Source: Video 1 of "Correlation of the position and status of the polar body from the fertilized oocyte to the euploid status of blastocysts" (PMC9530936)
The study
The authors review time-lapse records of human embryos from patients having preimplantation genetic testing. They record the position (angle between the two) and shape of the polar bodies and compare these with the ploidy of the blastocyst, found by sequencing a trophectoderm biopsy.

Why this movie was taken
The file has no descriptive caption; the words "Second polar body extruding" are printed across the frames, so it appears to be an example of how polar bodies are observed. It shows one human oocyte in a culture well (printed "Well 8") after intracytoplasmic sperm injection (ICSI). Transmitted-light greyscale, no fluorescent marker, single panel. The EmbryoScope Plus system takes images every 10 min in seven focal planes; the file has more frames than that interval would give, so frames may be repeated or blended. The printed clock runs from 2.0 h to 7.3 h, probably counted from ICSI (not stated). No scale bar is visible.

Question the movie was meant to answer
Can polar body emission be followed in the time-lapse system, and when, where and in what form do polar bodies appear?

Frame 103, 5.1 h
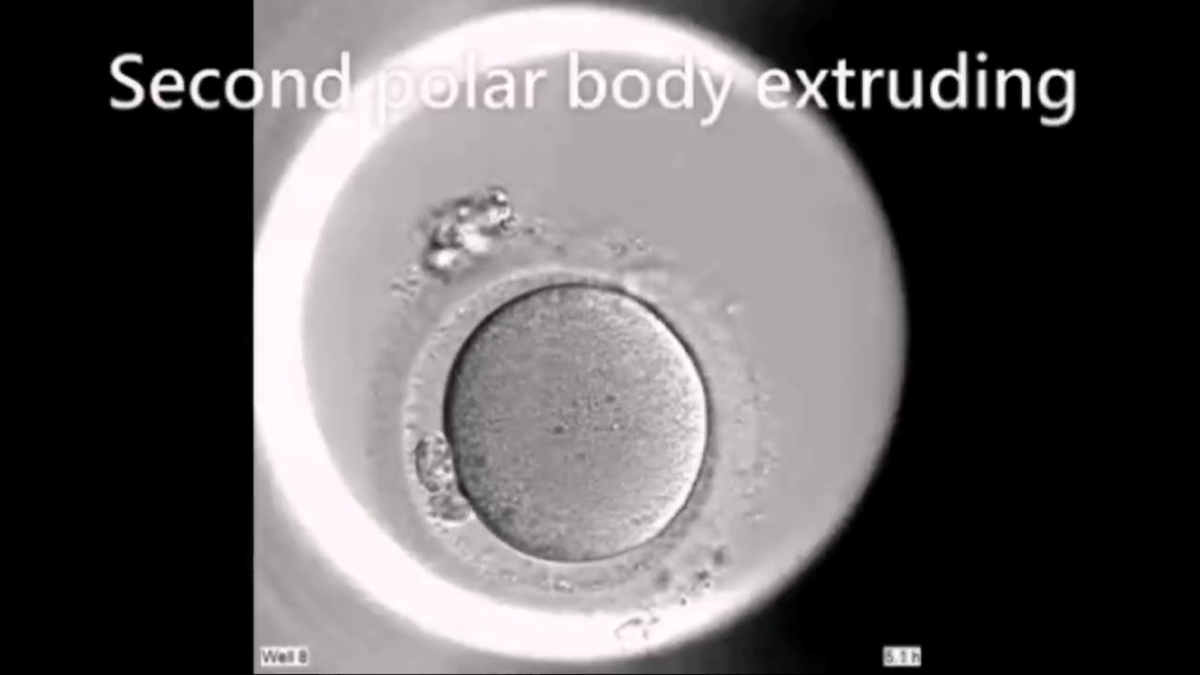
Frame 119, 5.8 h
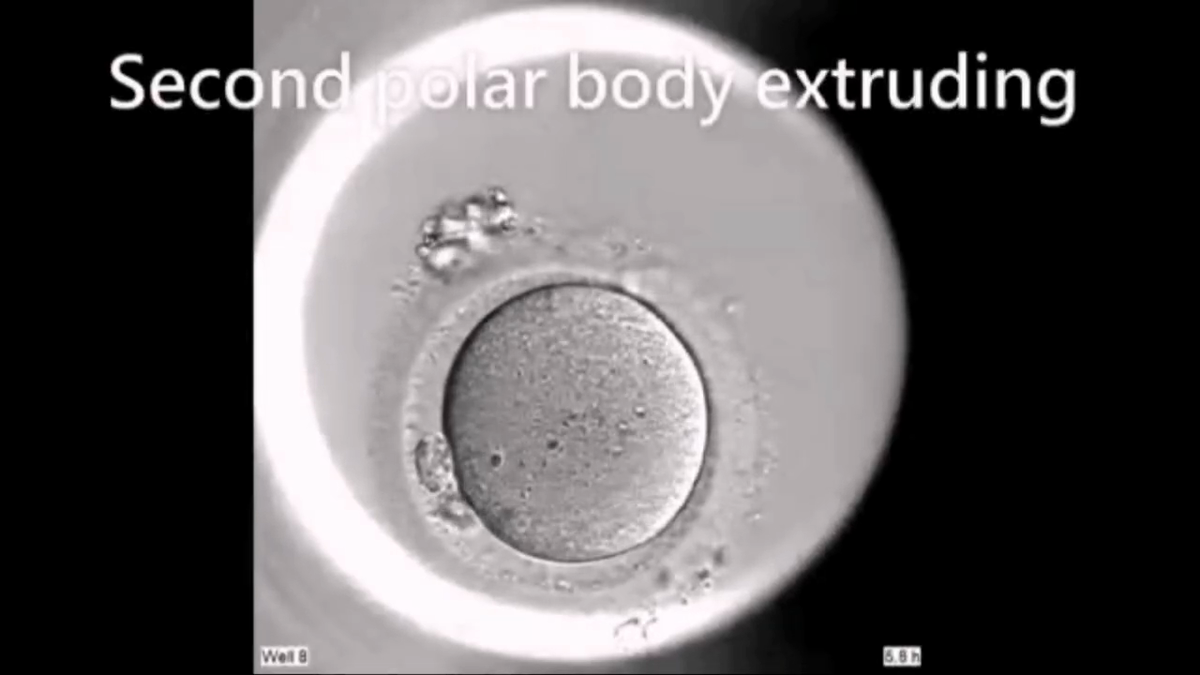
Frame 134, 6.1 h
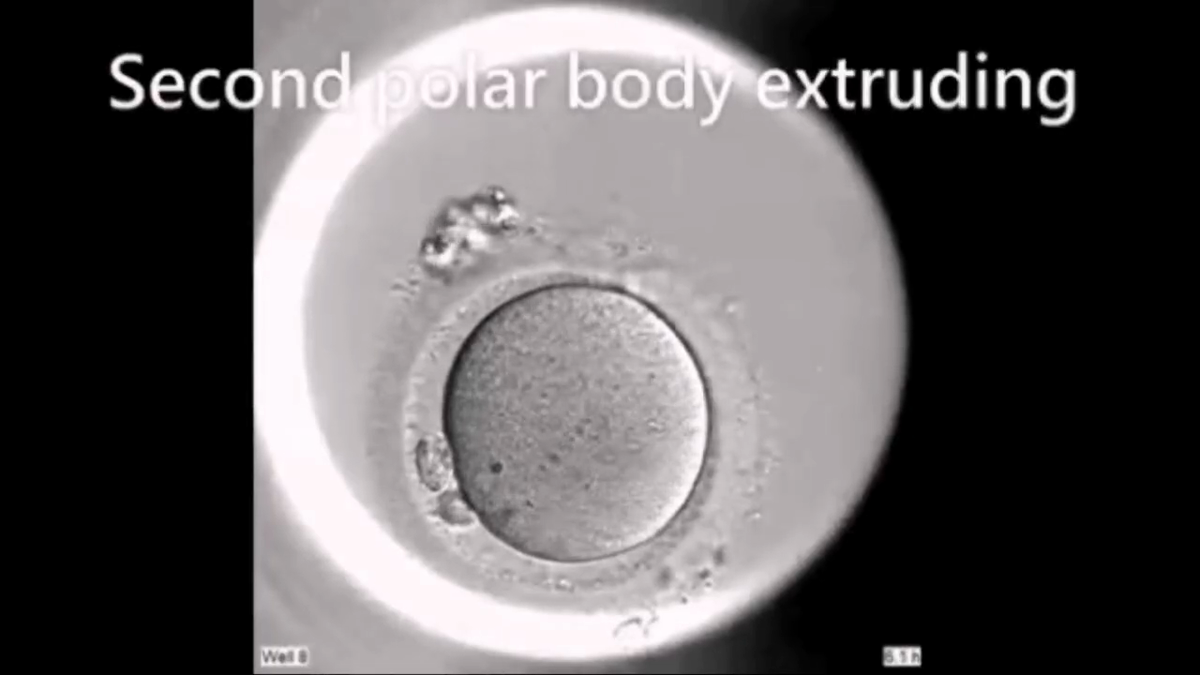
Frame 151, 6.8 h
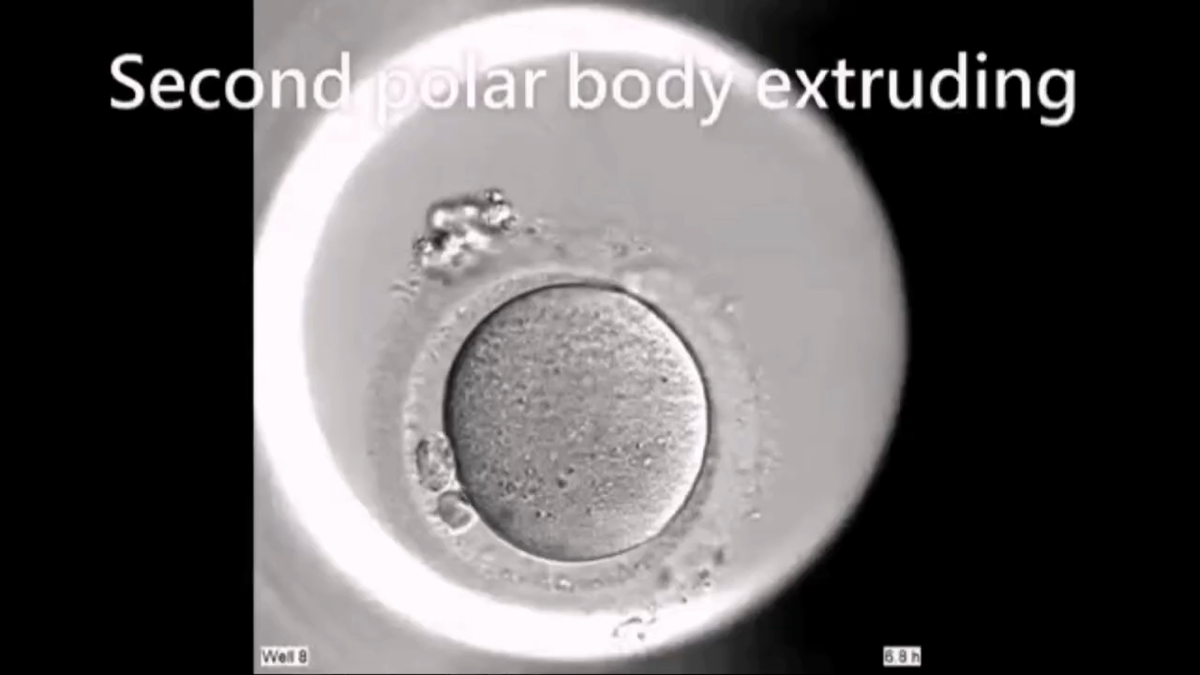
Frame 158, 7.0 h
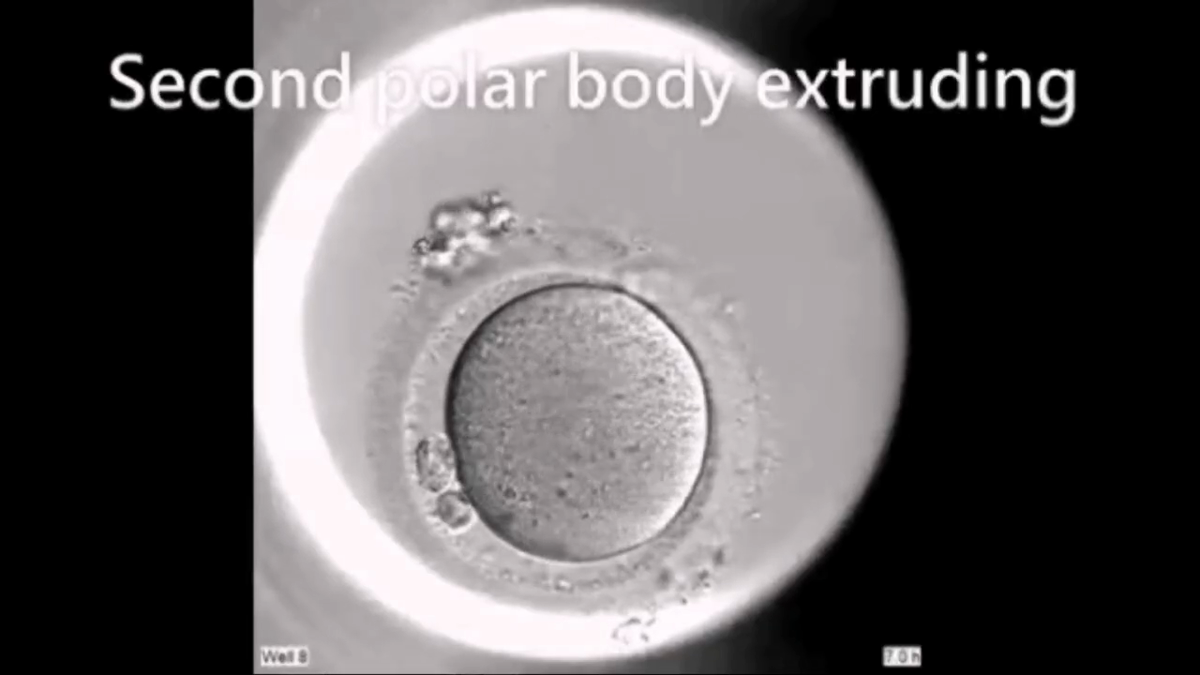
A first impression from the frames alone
Abrupt rounding of the second polar body about 2.5 h after it emerged, possibly marking late abscission. Seen: the second polar body is lumpy with a ragged edge at 5.8 h and still so early at 6.0 h. By the frames around 6.0-6.1 h it has a smooth edge, and it is a compact rounded cell by 6.3 h and until the end. Its main change therefore takes about one or two imaging intervals, after roughly two hours of irregular shapes. Known: amoeba-like movement is common in human second polar bodies. Inference: a rapid, lasting change suggests a switch in cortical state. Sealing of the bridge to the egg, or re-formation of a nuclear envelope in the body, could cause it. A tilt is a simpler alternative.

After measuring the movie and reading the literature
A restless polar body rounds up and quietens
In one fertilised human egg, the small second polar body changes shape for about three hours and then becomes round and moves less for the last hour of the movie; why it does so, and whether it has just separated from the egg, cannot be told from this movie.

The tests that would tell why this cell rounds up could not be run: there are no other focal planes, no bridge or nuclear marker, no second movie and no frames after 7.3 h. What follows is one event in one embryo.

A fertilised human egg buds off a small cell, the second polar body. Here budding starts at about 3.0 h, near the paper's mean of 3.21 h. The first reader saw the body turn from lumpy to round near 6 h and suggested a switch, perhaps the moment of final separation.

Rounding is present but milder than described. My own first outlines exaggerated it, because a fixed mark in the zona, visible before the polar body existed, had been counted as a point of the cell. With that mark left out of all 19 sharp frames, circularity is 0.57-0.83 in 8 frames from 4.3 to 6.0 h and 0.85-0.94 in 6 of 6 frames afterwards. The rise from 6.0 to 6.3 h, 0.78 to 0.90, lies within overlapping drawing error. Resemblance to the last image climbs gradually until 7.0 h, and the steps at 6.0-6.3 h are no larger than earlier ones. So it is not abrupt.

Nor is it the first rounding. The body was as round at 4.0-4.2 h (0.92, 0.91), then flattened to 0.57 in one step. A later loss of the round form cannot be ruled out.

The clearest difference is quietness. After 6.3 h, 4 of 4 steps show less change than any of the 14 earlier steps. The neighbouring first polar body stays the same throughout. Sharpness inside the egg does vary, so a small focus change, or a roll of the polar body alone, remains possible.

The plainest account is amoeboid activity dying down. In 282 human ICSI zygotes amoeboid second polar bodies were the commonest class, 42.6%. The text of that paper gives no timing for settling and names change over time as something to observe more carefully. What this movie adds is one timed example.

Abscission is untested. The body still lies against the egg at 7.3 h, which does not prove a bridge. Mouse second polar bodies exchange injected protein with the egg during the one-cell stage, probably stopping by the two-cell stage; whether humans do is unknown. Return of the polar body to interphase is also possible, but no nucleus is resolved.

The source paper scores shape once, at extrusion; its text and four figures do not show the later change. Scoring rounding against pronuclear appearance in stored records would settle whether this is general.

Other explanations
1. Late abscission sets off rounding (about 5%). Untested here: no bridge is resolved. For: timing only. Against: the body was equally round an hour after emergence; PB2 still lies against the egg at 7.3 h (inspection; contact is not proof of a bridge). In mouse, protein injected at the one-cell stage passes both ways and transfer probably stops only by the two-cell stage; the authors do not know whether this holds in humans.
2. Nuclear envelope formation or interphase entry relaxes the PB2 cortex (about 10%). Untested. For: near pronuclear stages by the clock (established knowledge). Against: no nucleus resolved in PB2 and no clear pronucleus by 7.3 h (inspection only).
3. Roll, tilt or focus shift (about 15%). For: one plane of seven; egg-interior sharpness varies 1.72-2.44. Against: first polar body and zona sharpness stable; outlined area 761 to 892 px between 6.0 and 6.6 h, a modest change, though this 17% growth also fits a roll or shift in focus.
4. Blending or compression artefact (under 2%): present in clock-sharp frames. The zona mark did exaggerate the change in my first outlines.

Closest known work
Nearest: PMC11989818 (opened; its figures and videos could not be viewed). Same: human ICSI second polar bodies classed static, amoeboid, shrinking, fragmenting or ruffling; 75.2% not static, amoeboid 42.6%. Differs: in the text read, no time course of rounding or settling within one body; it names change of behaviour over time as something to observe more carefully. What is left as new: one timed example (restless about 3 h, rounder and quieter from 6.3 h).
PMC9337984 (opened): mouse PB2-zygote protein and RNA exchange during the one-cell stage via the midbody; no shape timing in the passages read.
PMC10654508 (opened): mouse meiosis I midbody and abscission; no second polar body shape timing in the passages read.
PMC3179692 (opened): forces of mouse second polar body extrusion, not later rounding, in the passages read.
PMC8713988 (abstract only): rounder-distorted-rounder shapes of whole zygotes.

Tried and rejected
Withdrawn: a check circularity (zona mark included in some frames, only 11 of 19 sharp frames outlined); with one rule for all frames the drop before rounding shrank from 0.66 to 0.78 at 6.0 h and the non-overlap claim failed. With the mark included by one rule in every frame it seems to touch, 6.0 to 6.3 h is 0.70 to 0.83, so the rise remains. Automatic edge tracing locked onto zona marks; not used. Dividing pixel change by rounded clock differences made false peaks. First crop missed the polar body; clock crops in checks were misplaced. Searches for human abscission timing or settling of the second polar body found none; titles and abstracts only.

